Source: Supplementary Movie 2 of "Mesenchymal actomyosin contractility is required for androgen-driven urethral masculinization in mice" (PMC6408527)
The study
The authors culture slices of mouse embryonic external genitalia and test what the contractile actomyosin system, particularly in the mesenchyme beside the urethral plate epithelium, does during androgen-dependent urethral development. Blebbistatin is used to inhibit nonmuscle myosin II.

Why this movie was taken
It is the control for a blebbistatin-treated slice shown in another movie. It is a single view of an E15.5 male slice, by the methods 150 µm thick, from ICR mice, and cultured at an air-liquid interface with the androgen DHT (10⁻⁸ M) and no blebbistatin. It was filmed on a CV1000 confocal scanner system. The frames are greyscale and look like transmitted light; no fluorescent marker is stated. The printed clock, rotated sideways, appears to read days, hours, minutes and seconds, from about 19 h to 37 h 17 min, or about 15 min per frame; what time zero means is not stated. Scale bar 20 µm. The caption gives only the movie number, so the match relies on the text and file order.

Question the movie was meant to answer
How do the mesenchymal cells near the urethral plate epithelium behave over time in a DHT-treated slice without the inhibitor?

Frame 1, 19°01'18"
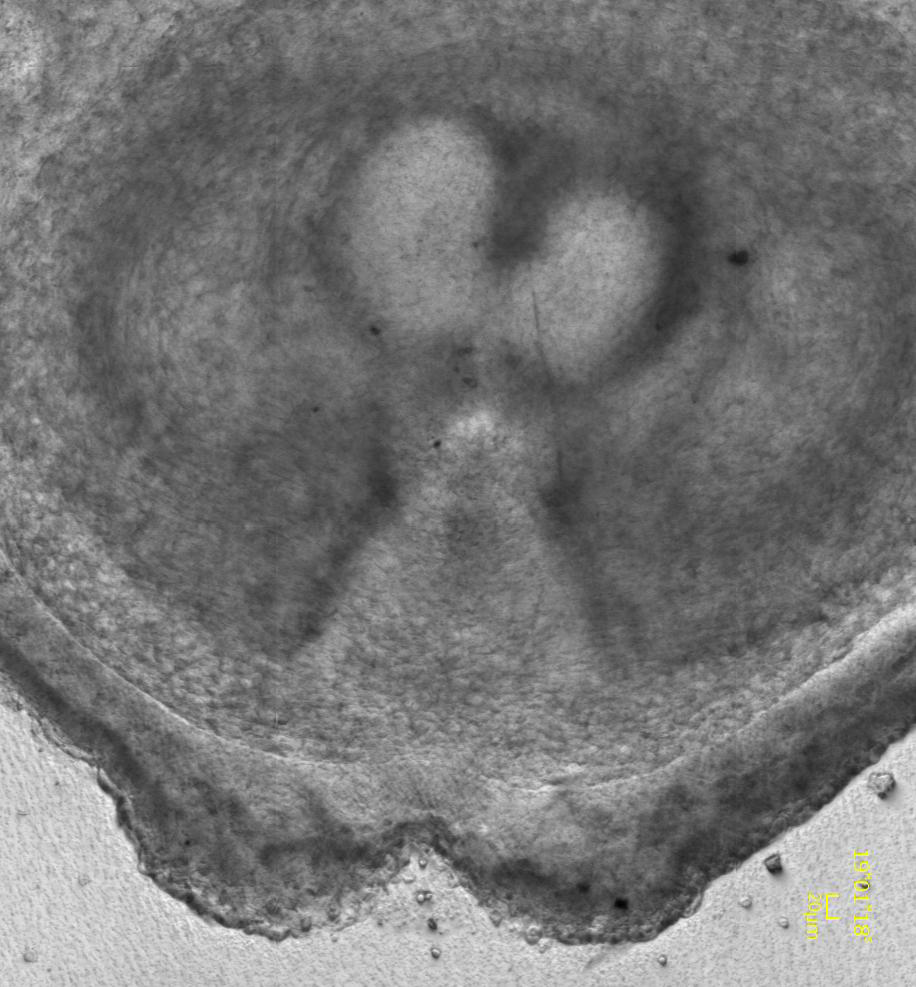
This is a living slice through the genital tubercle of an E15.5 male mouse, at the age when androgen drives urethral masculinization. From other work, DHT acts largely through androgen receptors in the mesenchyme. Genital mesenchymal cells migrate toward the midline urethral plate under androgen and form a condensed mass there, a step needed for a male-type urethra (PMC10472535). Nonmuscle myosin II pulling on actin could power this movement, so this slice, given DHT and no blebbistatin, should show how the mesenchyme behaves with contractility intact.

At the start, the tissue has clear compartments. A thick outer layer, probably surface epithelium, meets granular mesenchyme along a sharp boundary and dips into a midline notch, which I take as the ventral side. Deep to it, a paler wedge with side-to-side grain widens toward that surface, flanked by denser bilateral mesenchyme. A small bright patch at the wedge's apex is the likeliest remnant of urethral epithelium, which looks pale in transmitted light in another slice from this study. The clear two-lobed area dorsal to it matches paired lobes lying dorsal to the urethral plate in that slice, so it is probably the paired corporal (erectile) rudiment and not the urethral lumen. Without a marker, both identities stay provisional. Denser tissue may simply be thicker or more crowded with cells, and one frame cannot show whether cells are moving.

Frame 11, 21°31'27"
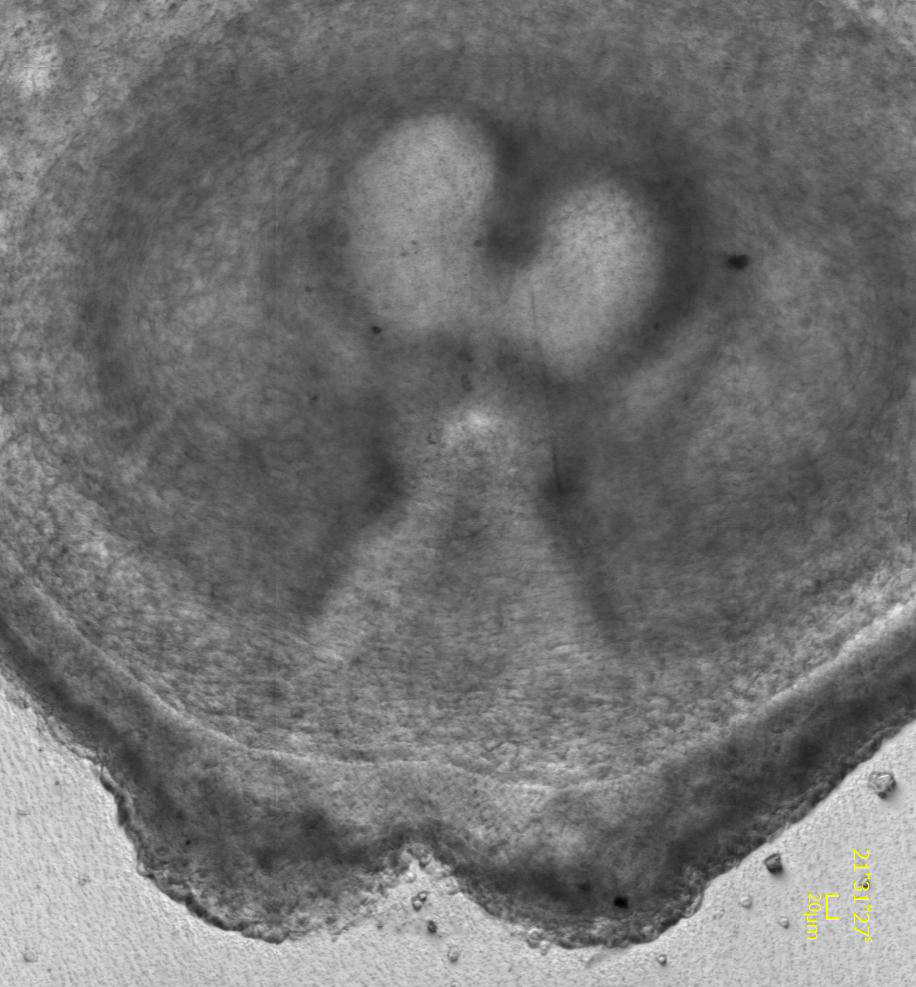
The mesenchyme is already converging on the ventral midline from both sides. Between the dense territories and the ventral epithelium, cell-sized grains stream inward at about 4 µm/h on the larger-lobe side and 5 µm/h on the smaller-lobe side, so tissue there gains roughly 10–15 µm in two and a half hours. Where the two streams meet, inside the pale wedge, the tissue turns and moves deep toward the apex at nearly 4 µm/h. Neighbouring grains keep pace, which suggests a collective flow, though pulling by contractile cells ahead and active crawling would look alike.

The ventral epithelium beside the notch barely moves, and debris outside the slice stays put, so this is neither stage drift nor uniform shrinkage: the mesenchyme shears past its epithelium. The side-to-side grain of the wedge lies along the flow, as expected of cells elongated in their direction of travel.

A darker midline core begins to show where the streams meet, probably because more tissue arrives than leaves and it crowds or thickens. The clear lobes almost hold their shape, and the notch becomes slightly shallower.

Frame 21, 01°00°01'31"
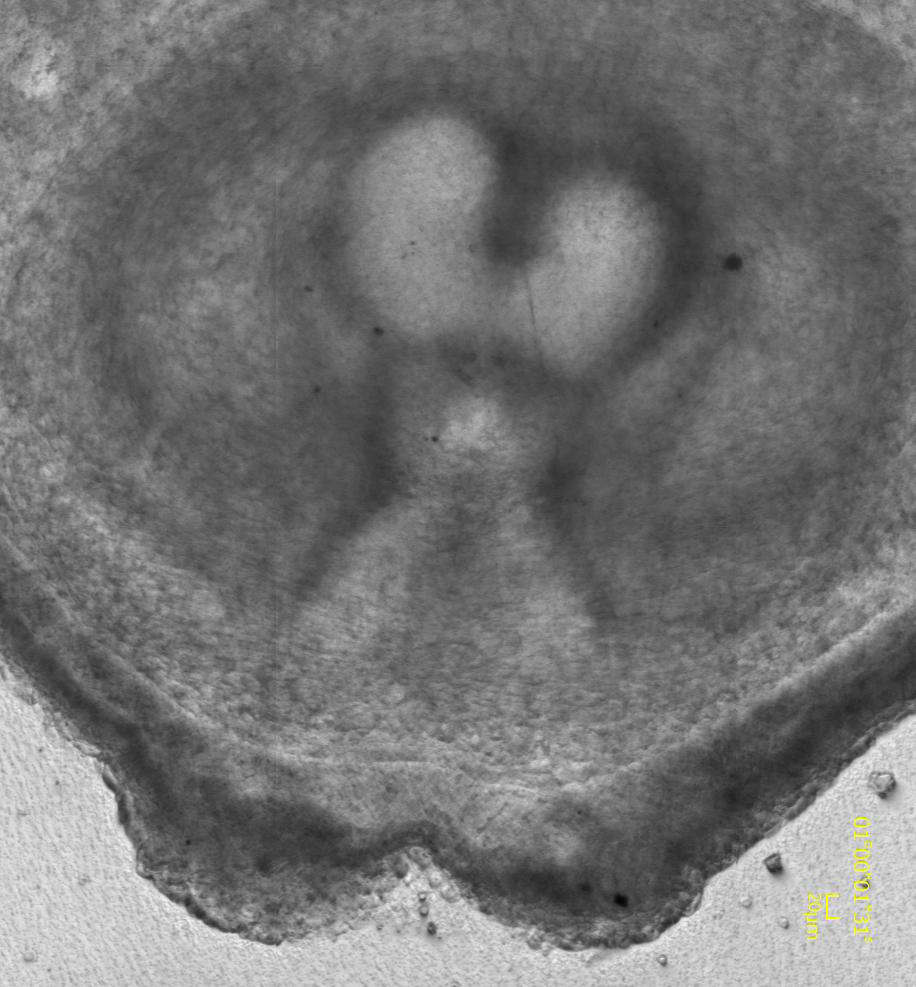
Convergence continues at almost the same pace, with inward flow of about 4 µm/h from each side and deepward flow of nearly 4 µm/h inside the wedge. The opposed directions, meeting at the midline, rule out a sideways drift of the slice. Tissue midway out on each flank has now travelled about 25–30 µm since filming began.

The dense midline core becomes broader, reaching about 90 µm across its middle, and clearer between its pale flanks. It also reaches up to the bright apical patch, partly setting that patch off from the tissue nearer the surface. It lies where the two streams meet, so mesenchyme is probably accumulating there and thickening out of the plane, as would fit condensation ventral to a separating urethra.

The lower corners of both flanking territories retreat from the ventral surface, probably carried inward and deep by the flow. The lateral surface of the slice also draws in, but by less than the mesenchyme inside it, while the ventral epithelium beside the notch stays in place. Some of the convergence may therefore be general compaction, but not most of it. The clear lobes and notch barely change.

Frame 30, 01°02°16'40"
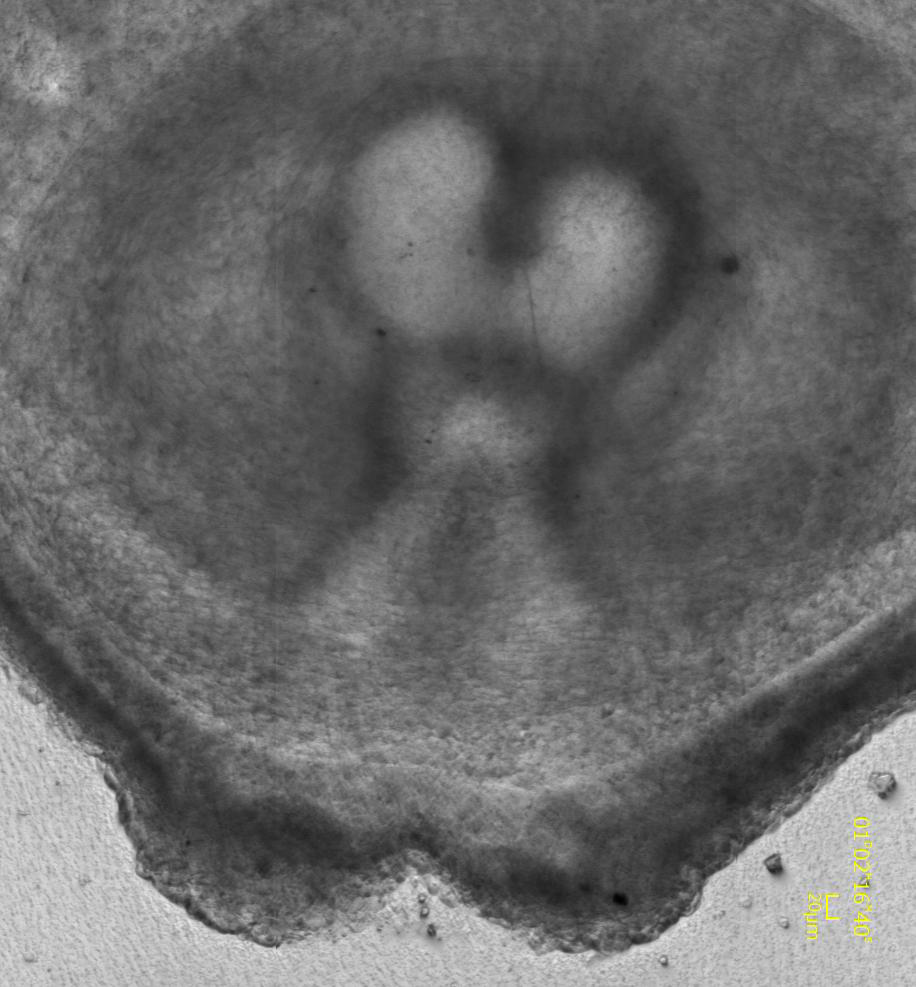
The two mesenchymal streams keep converging, at about 3.5 µm/h on the larger-lobe side and 4.4 µm/h on the smaller-lobe side, and the wedge still moves deep at about 3 µm/h. The fine side-to-side striations in the wedge and its pale flanks run along this flow. They are only slightly stronger than before, which suggests that cells or matrix were already aligned and remain so while the tissue moves. Actomyosin tension across the midline is a plausible cause, though neither actin nor myosin is visible here.

The midline core darkens without widening, as expected if arriving tissue packs or piles up in depth and does not spread sideways. The lower corners of the flanking territories fade and recede a little further from the ventral surface as their tissue is carried inward.

Tissue immediately beside the lobes moves far less than the ventral mesenchyme, and the lobes scarcely change shape apart from a few micrometres of deepward extension of the smaller one. Convergence is thus concentrated ventral to them, between the urethral region and the surface, where the continuous ventral epithelium stays nearly still.

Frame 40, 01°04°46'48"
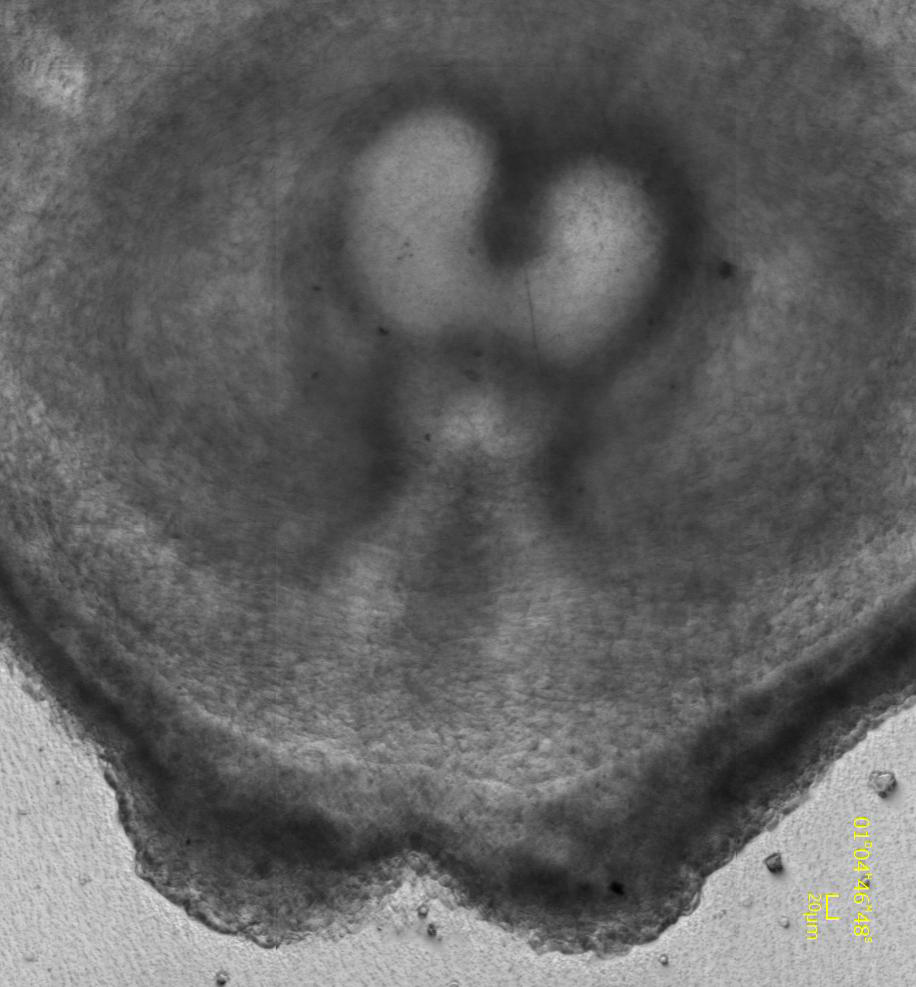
The mesenchyme still converges, but the flow is beginning to slow: about 3 µm/h on the larger-lobe side, nearly 4 µm/h on the smaller-lobe side, and 2.4 µm/h deepward inside the wedge. Probably the crowded midline resists further inflow, or contractile drive is fading; the movie cannot separate these.

The dense core narrows across its middle, from about 90 to 80 µm, and darkens and broadens nearer the apex, so the accumulated tissue now extends deeper, in the direction the wedge is moving. Its pale flanks dim as the neighbouring territories lose their distinct lower corners. Cells are probably crowding or overlapping at the midline, as would fit actomyosin-driven condensation.

Side-to-side striations persist across the wedge, while rounded, coarse grain is clear just beneath the epithelium even at the midline. That thin zone hardly moves, so alignment is strongest where the tissue is flowing and weakest where it is anchored.

The lateral surface draws in a little further, which suggests some general compaction. The smaller lobe shifts deeper by several micrometres, but neither lobe closes.

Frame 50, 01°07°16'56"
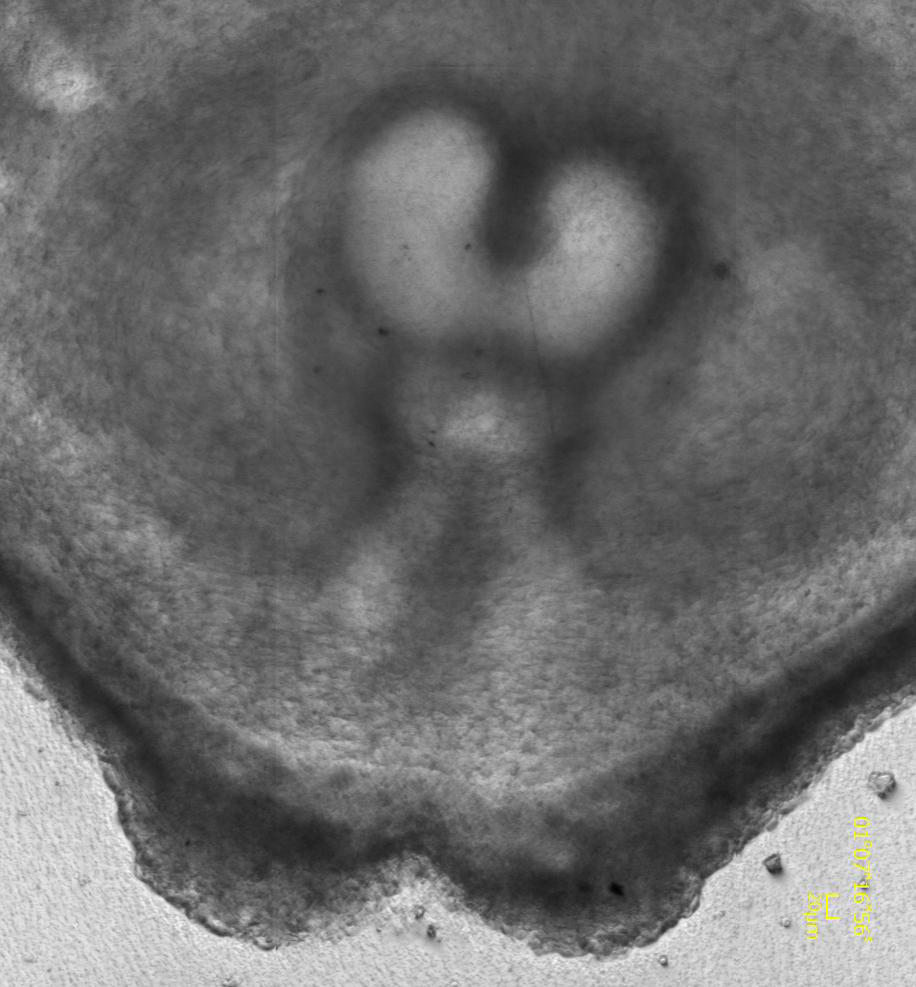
The midline mesenchyme is becoming asymmetric while convergence slows to about 2 µm/h on the larger-lobe side and 3 µm/h on the smaller-lobe side. The dense core tilts further, to roughly 20° from the midline, with its ventral end leaning toward the larger lobe. The line where the opposing streams meet has shifted the same way in the ventral wedge, so the stronger stream from the smaller-lobe side probably pushes or pulls the core over. Unequal contractile pull or an oblique slice could both make the streams unequal.

The pale flank on the smaller-lobe side widens and brightens as the core leans away. The core itself keeps darkening, and its deep part broadens toward the apex, so tissue is still accumulating there although the deepward flow in the wedge has fallen to about 1.3 µm/h.

Transverse striations persist in the wedge, while coarse grain remains beneath the epithelium. The lateral surface of the slice has stopped drawing in, yet the mesenchyme keeps moving inward, which argues against compaction as its main cause. The lobes show no closure, and the notch persists.

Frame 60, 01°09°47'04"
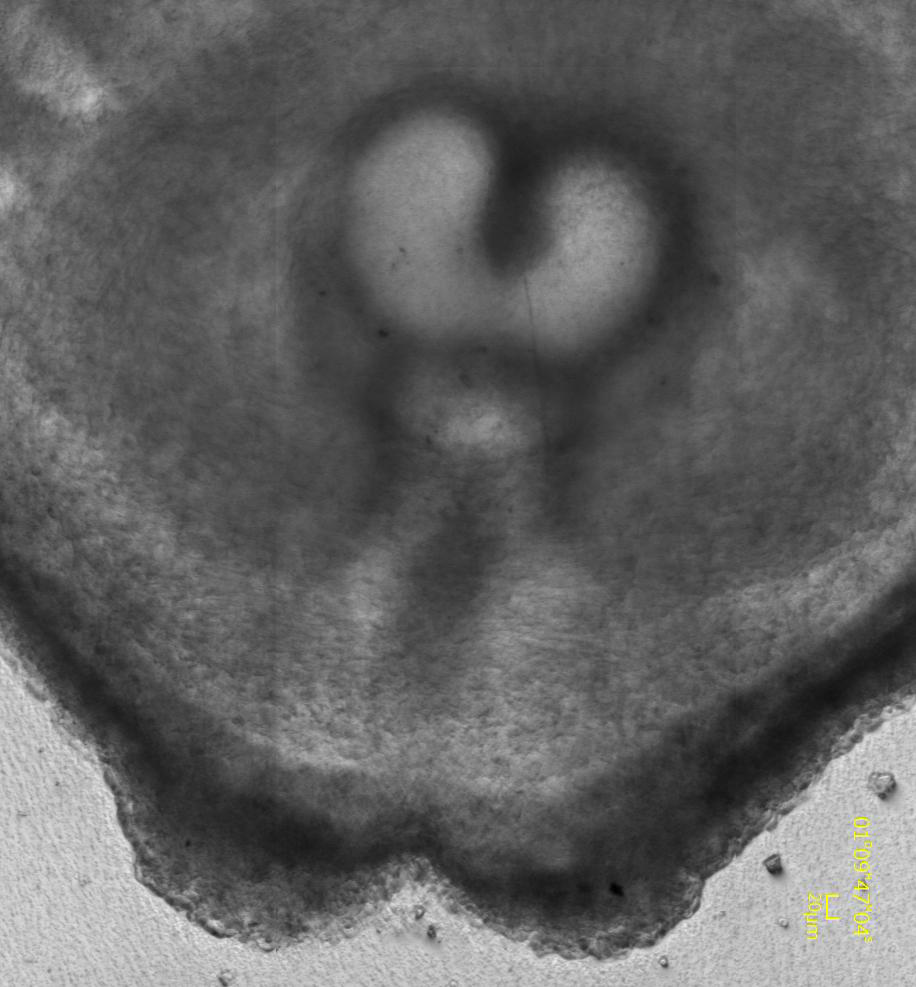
The midline mesenchyme is condensing further as the slowed streams, still about 2–3 µm/h from each side, keep feeding it. The dense core becomes distinctly darker and more sharply edged, while its width stays near 75–80 µm. Incoming tissue is therefore probably packing closer or thickening in depth, not squeezing the core narrower. The core's tilt eases slightly but remains.

The strongest side-to-side striations now run through the pale flank beneath the smaller lobe, next to the core, on the side where inflow is slightly faster. Elongated cells or matrix drawn out along the flow could produce this. A speck beside that lobe shifts inward by about 6 µm, while one beside the other lobe hardly moves, so convergence around the lobes is also uneven. A pale patch in the far dorsolateral tissue drifts inward too, but the tissue around it moves less than the ventral mesenchyme.

Rounded grain persists beneath the epithelium, which stays nearly still beside the notch. The lobes remain open, so the mesenchyme gathers without any collapse of the structures dorsal to it.

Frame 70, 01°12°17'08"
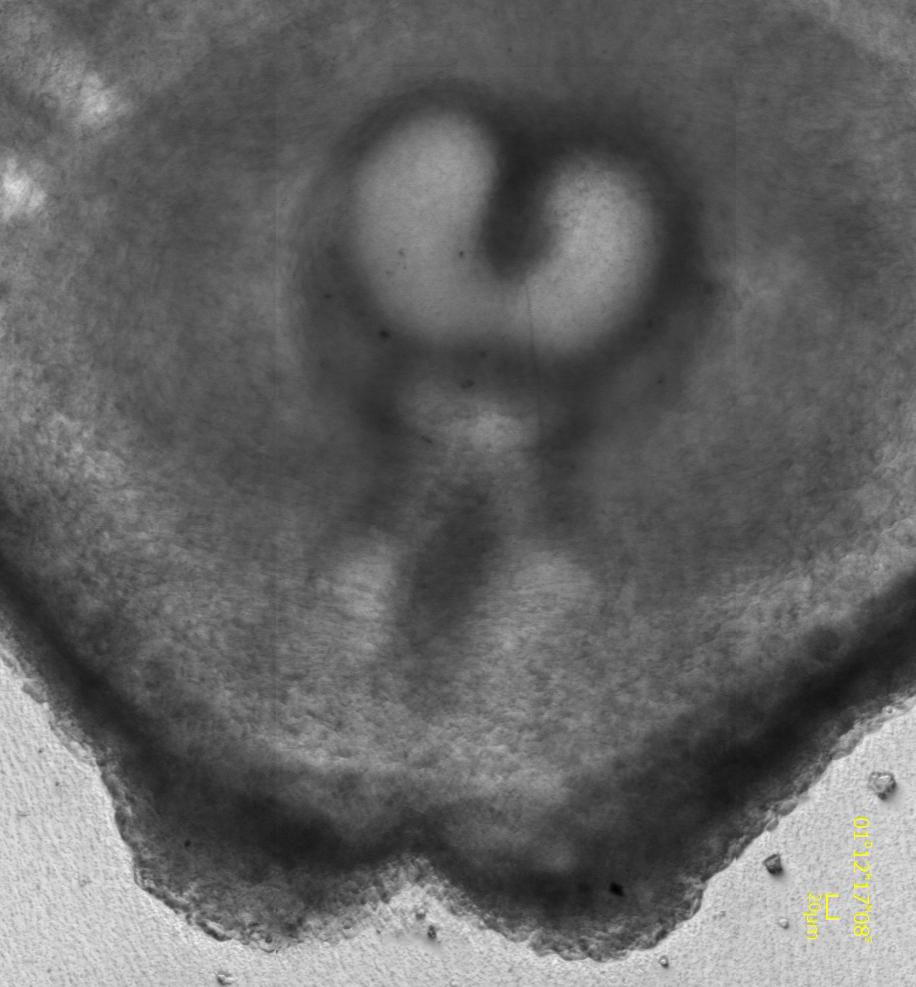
Mesenchymal convergence is winding down: inward flow averages about 1.4 µm/h on the larger-lobe side and 2 µm/h on the smaller-lobe side, well under half its speed at the start of filming. The crowded midline may be mechanically jammed, or the cells may be finishing their movement; declining health after long culture could also contribute.

The midline core resolves into a compact, sharply edged oval, still slightly tilted and separate from the pale patch above it. Its deep part broadens a little while its middle keeps its width, and the pale flanks shrink to patches beside it, consistent with cells packed around the midline. Striations persist in these flanks, but tissue farther lateral on the larger-lobe side shows no clear gain in alignment, and the whole slice looks softer as it darkens.

A rounded dark body about 30 µm across becomes distinct at the inner edge of the lateral surface layer on the smaller-lobe side. It could be an epithelial bud, a cell cluster or a vesicle. The larger lobe's outer wall draws in by a few micrometres, but both lobes stay open and the notch holds.

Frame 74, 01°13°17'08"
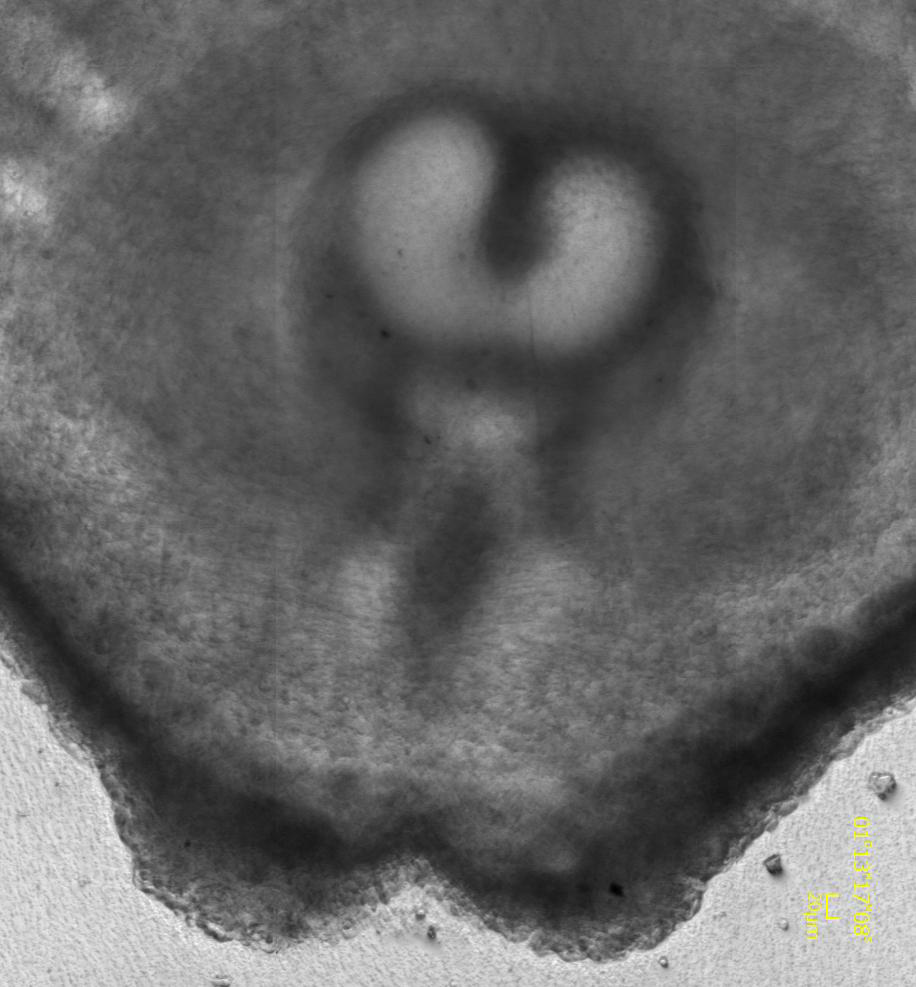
The mesenchyme has nearly settled: over this last hour it still creeps inward at about 2 µm/h on the smaller-lobe side, but at only about 1 µm/h or less on the other, close to what this interval can resolve. The opposed convergence that built the midline mass has therefore faded and has not reversed, so the condensed arrangement is being maintained.

The midline core stays compact, dark and sharply edged without measurable further narrowing, with its ventral end still leaning toward the larger lobe. Transverse striations remain in the pale flanks beside it, while rounded grain persists nearer the epithelium, so alignment is retained after most of the flow has ended. This fits cells or matrix held under sustained tension, but aligned tissue could also simply keep its shape.

The rounded body at the inner edge of the lateral surface layer stays in place. The lobes remain open, and the notch and outer epithelium keep their shape, so the reorganization stays confined to the mesenchyme between the urethral region and the ventral surface.

